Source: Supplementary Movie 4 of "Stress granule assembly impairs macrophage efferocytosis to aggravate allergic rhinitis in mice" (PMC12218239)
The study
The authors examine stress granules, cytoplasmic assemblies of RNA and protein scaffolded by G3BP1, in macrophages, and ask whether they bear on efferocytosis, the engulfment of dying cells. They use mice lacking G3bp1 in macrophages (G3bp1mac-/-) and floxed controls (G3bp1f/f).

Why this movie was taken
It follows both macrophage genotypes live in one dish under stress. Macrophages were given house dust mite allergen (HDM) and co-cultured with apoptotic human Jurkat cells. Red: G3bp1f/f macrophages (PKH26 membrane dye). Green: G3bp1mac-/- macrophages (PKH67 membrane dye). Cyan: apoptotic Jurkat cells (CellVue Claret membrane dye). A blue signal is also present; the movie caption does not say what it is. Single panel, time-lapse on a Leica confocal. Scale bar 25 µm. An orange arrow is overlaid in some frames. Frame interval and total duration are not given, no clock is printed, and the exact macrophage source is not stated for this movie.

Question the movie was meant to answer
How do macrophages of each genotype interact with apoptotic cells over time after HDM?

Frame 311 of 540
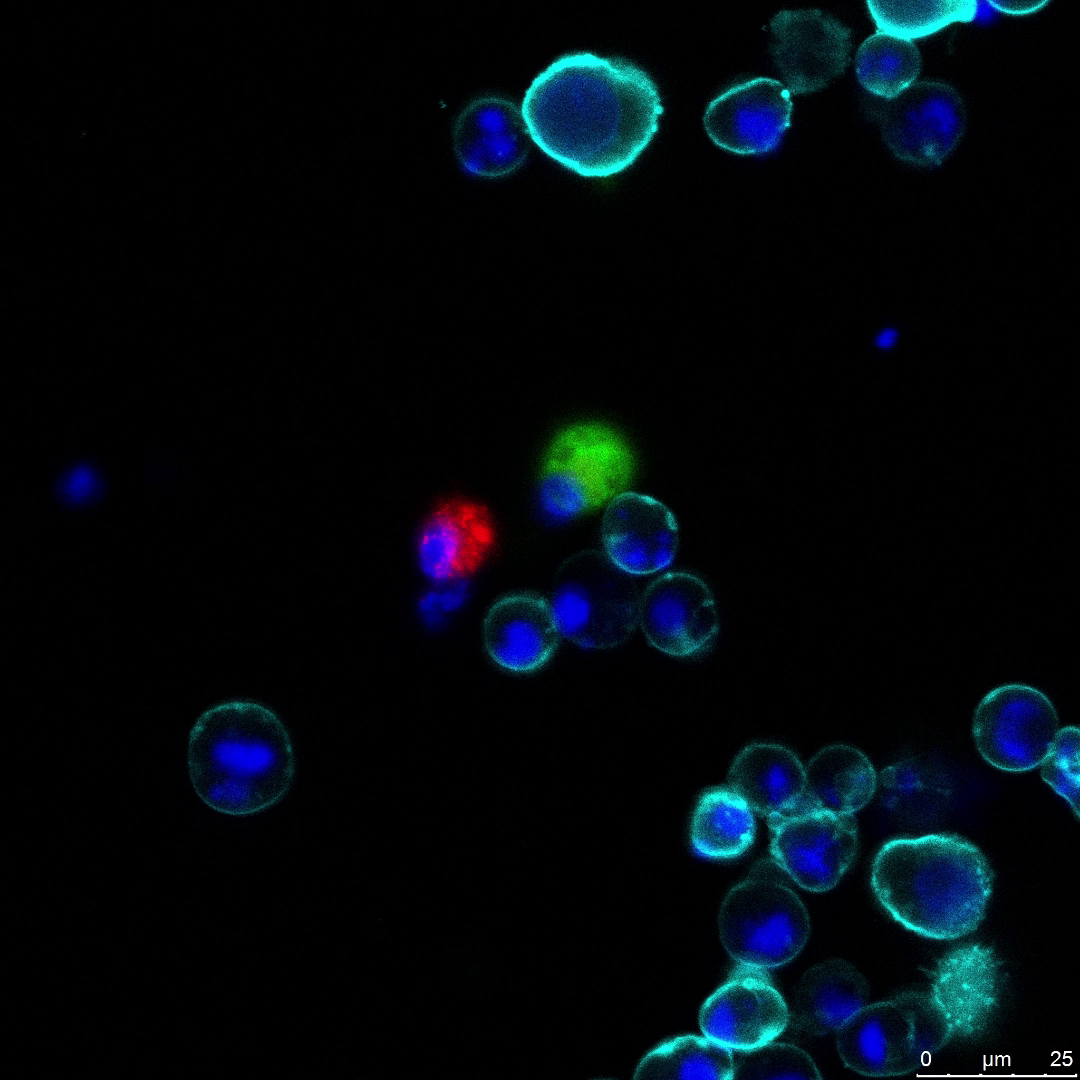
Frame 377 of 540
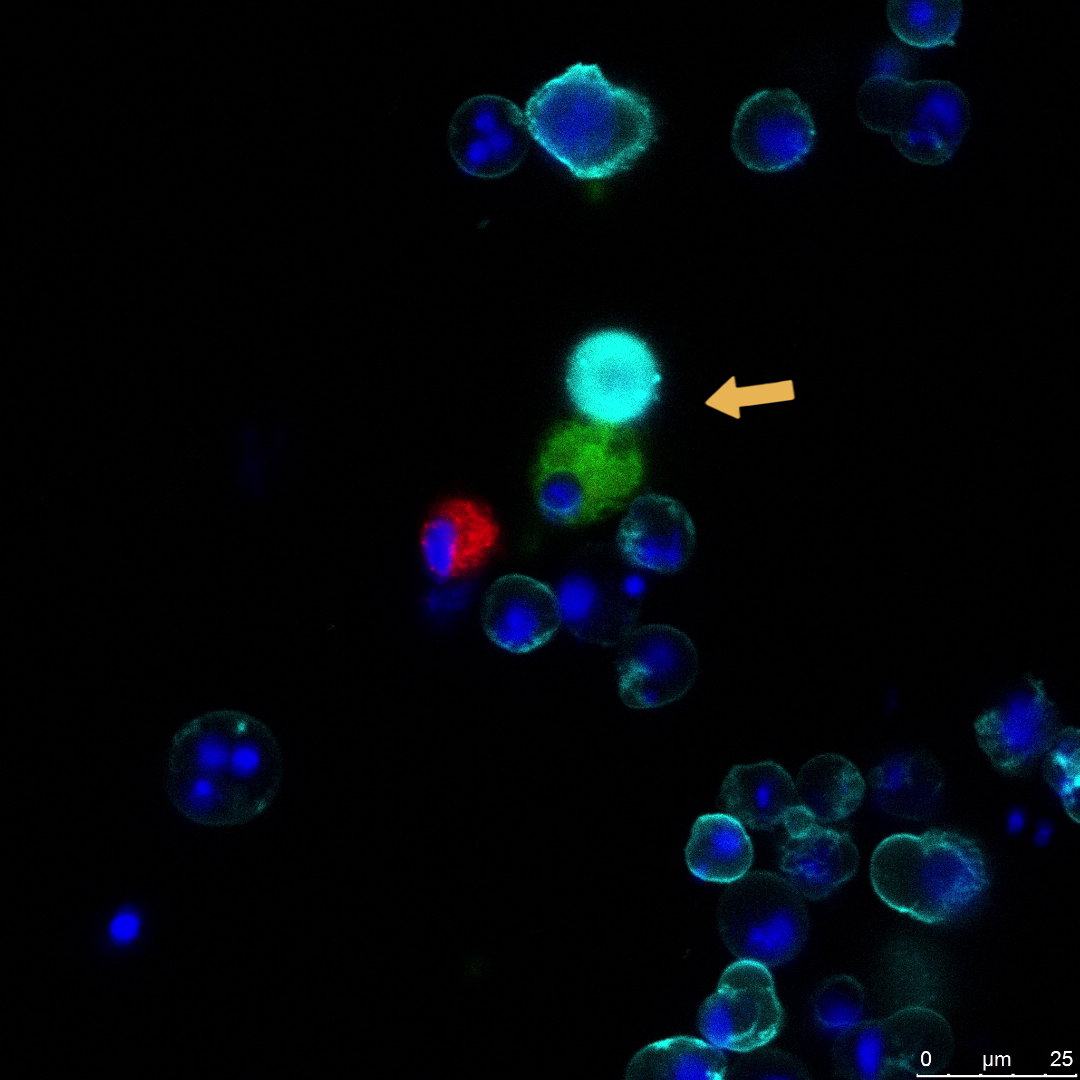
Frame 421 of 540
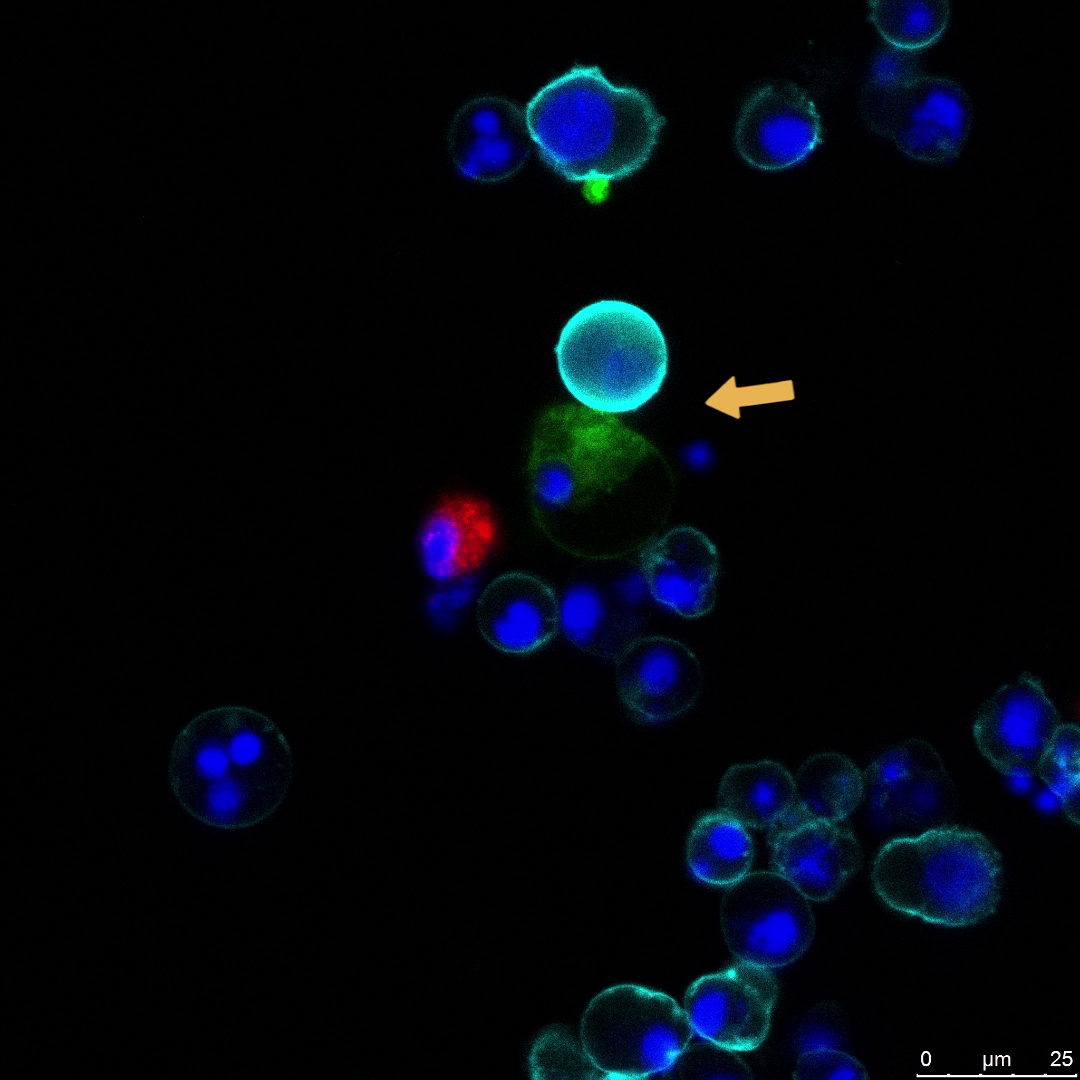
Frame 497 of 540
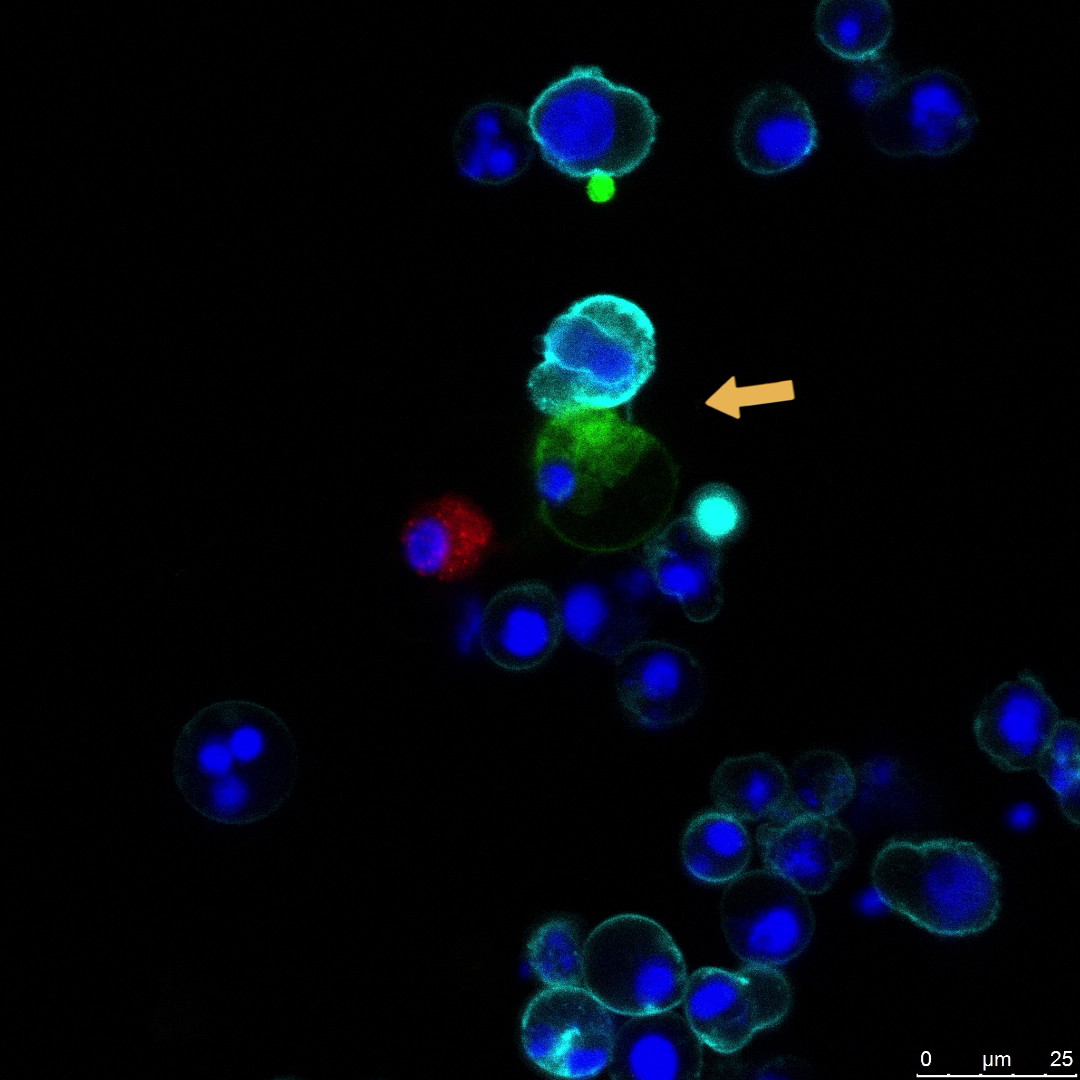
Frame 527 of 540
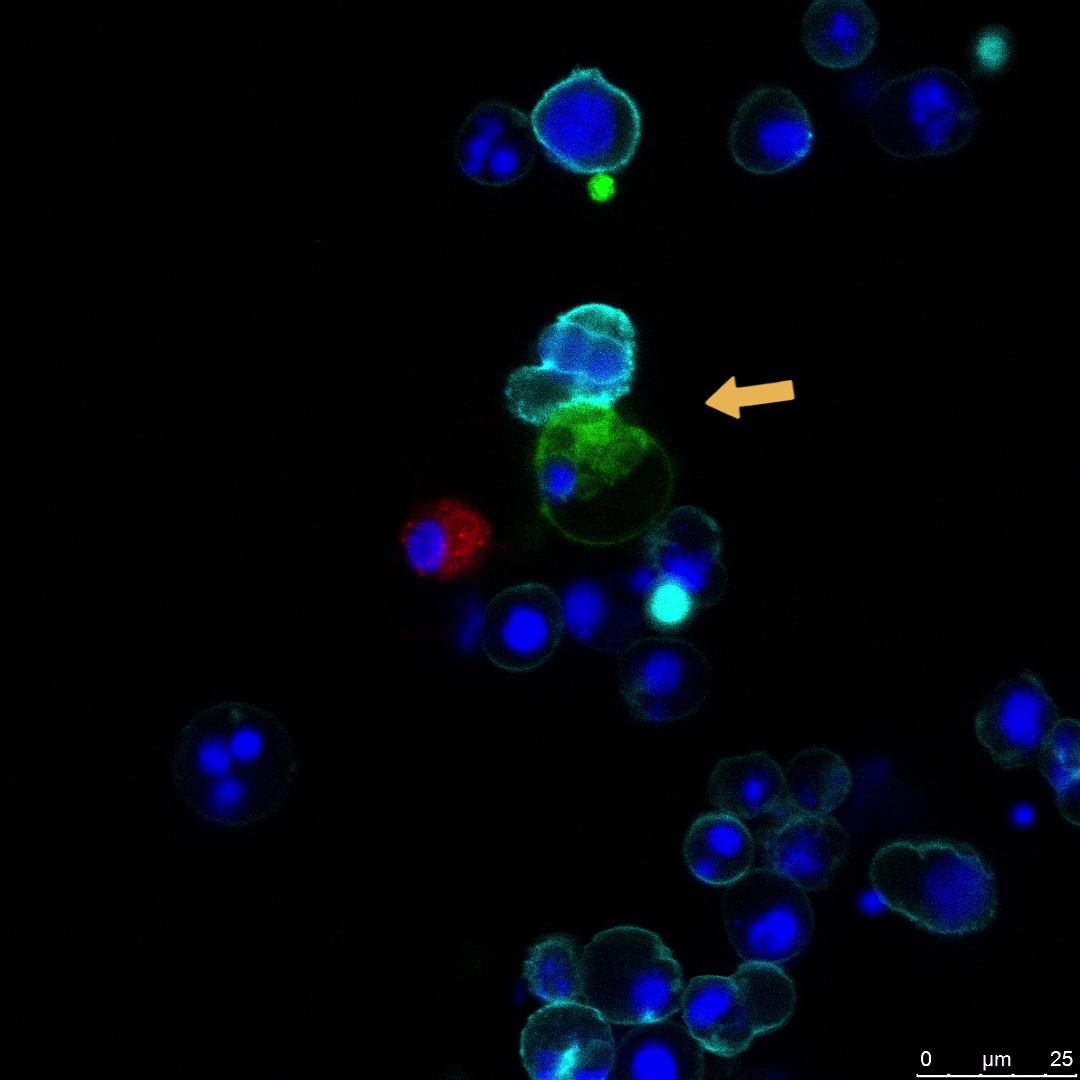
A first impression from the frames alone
The knockout balloons at the pole opposite its new prey, soon after contact. Seen: the bright Jurkat cell is against the knockout by frame 376. By frame 391 a large dye-poor bulge with a thin PKH67 edge is present on the far side, and it stays to the end. Earlier prey contacts, including one lasting from frame 46, had no such sequel. Known: giant blebs form where membrane separates from the actin cortex, and lytically dying macrophages can balloon. Inference: actin drawn to the contact could weaken the far cortex, or the cell could already have been dying and the timing be chance. Fusion of the vacuoles present since about frame 61 into one huge vacuole is a third option. The control swelled later with no Claret-labelled contact, so contact is not required for swelling.

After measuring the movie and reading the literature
Macrophage balloons, but not clearly because of prey
A mutant immune cell swells into a large sphere one image after a dying cell drifts against it, but the swelling pushes into the place where an older dying cell had rested, and the one normal immune cell beside it balloons a little later, so the new contact is not shown to be the cause.

The cause of this swelling cannot be tested here: there is no death dye, actin marker, fluid-phase dye, prey-free field or frame interval, and only one macrophage of each genotype. What is seen is that both of the two macrophages balloon.

The knockout's swelling is real. The file holds 36 acquisitions. A bright Jurkat cell appears against the knockout at acquisition 26 (frame 376). At 27 (frame 391) a dye-poor compartment with a thin PKH67 edge is present, and by 28 the cell is one sphere about 23 um across, up from about 16 um. It stays so to the end. Other cells keep their sharpness and a neighbouring Jurkat is pushed about 5 um, so it is not a focus artefact.

The proposed meaning, that new prey draws actin and weakens the opposite pole, is not supported. The clear compartment lies 139-153 degrees from the new prey, but within about 7-21 degrees of where an older Jurkat sat. A patch inside the later bulge carried that Jurkat's colour until acquisition 26 and lost it at 27. 'Away from the prey' and 'towards the prey' describe the same bulge. Only one of about five prey onsets on or near this cell was followed by swelling; a chance match within one interval is about one in seven (inference). The control grows two balloons in different directions from about acquisition 32-33, with no bright prey seen arriving.

Several measurements go the other way. The knockout swells about five acquisitions before the control and in the step right after contact, its dye is already mottled at contact, and its body shifts about 3.6 um towards the prey. A contact trigger therefore remains possible. Nor is death shown: nuclear blue does not step up and the nucleus keeps its size.

The form is that of known ballooning of stressed or dying macrophages. The nearest paper opened, PMC5216131, shows it live in secondary necrosis; PMC9754625 and PMC11433784 show it in pyroptosis and infection. Nothing is left as new but a single coincidence in time. Vacuole fusion is less likely, since rounded vacuoles persist and no inner limiting membrane is seen.

The source paper prints a late time point as Fig. 3i, the bulge visible but uncommented, as efferocytosis. Searched text, Supplementary Fig. 3 and peer review do not discuss it. Movies 1-3 are FRAP close-ups. The caution is narrow: late in this movie both macrophages are ballooned, so its last frames are poor evidence about engulfment.

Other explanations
1. Prey contact redirects actin and weakens the far cortex (the proposed reading): about 10%. For: 1 of 1 swelling event follows a contact by one acquisition, on the broadly opposite side; body moves towards prey. Against: 139-153 deg, not 180; bulge within about 7-21 deg of the OLDER Jurkat, which it displaces; only 1 of about 5 prey onsets (TP4, 5, 7, 18, 26) was followed by swelling; control ballooned without it. A random onset would fall one step after one of 5 onsets in 35 intervals about 1 time in 7 (inference), so chance is easy but contact is not excluded.

2. Contact as a non-directional trigger in an already weak cell: about 18%. Fits timing and mottling at TP26; cannot be separated from chance with one event.

3. Fusion of vacuoles: about 5%. Against: vacuoles were small and upper-left, rounded ones remain in the body after swelling, and the body/lumen boundary is ragged with no bright limiting membrane. No fluid-phase dye to exclude it.

4. Laser exposure as the cause of the stress: compatible with the lead reading; untestable without an unscanned field.

5. Focus or display artefact: about 2% (neighbour displaced).

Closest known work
Nearest: PMC5216131 (opened): time-lapse confocal of macrophages whose blebbing progresses to membrane swelling and ballooning (secondary necrosis) through DFNA5. Same: macrophage, balloon. Differs: etoposide/VSV trigger, with LDH/PI proof of death.

PMC9754625 (opened): pyroptotic mouse and human macrophages keep a ballooned membrane when rupture is blocked by glycine or NINJ1 loss. Same: persistent thin-membrane balloon. Differs: defined inflammasome trigger.

PMC11433784 (opened): infected alveolar macrophages swell and blow large bubbles live, with PI.

PMC10921740 (search abstract only): HDM mouse asthma and macrophage pyroptosis. PMC13061334, PMC11838726 (abstracts only): phagocytic membrane tension.

What would be left as new: only the link in time and direction to a new prey contact, seen in 1 event and not supported here.

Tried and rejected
- Low-threshold knockout footprint merged with prey and arrow from TP26; replaced by rim fit.
- First bulge circle fit wandered onto Jurkat rims before TP27 and had few points; discarded.
- A check returned nothing; replaced by a check, whose centres are fixed at TP34 and so miss the smaller TP32-33 balloons seen in a check.
- Nuclear blue as a death readout: no step, dye status unknown; it does not support death.
- Early area decline as a sign of sickness: confounded by the focus step at TP24.
- Movies 1-3 as controls: wrong assay.
- No published opposite-pole bleb found; the search covers titles and abstracts only.

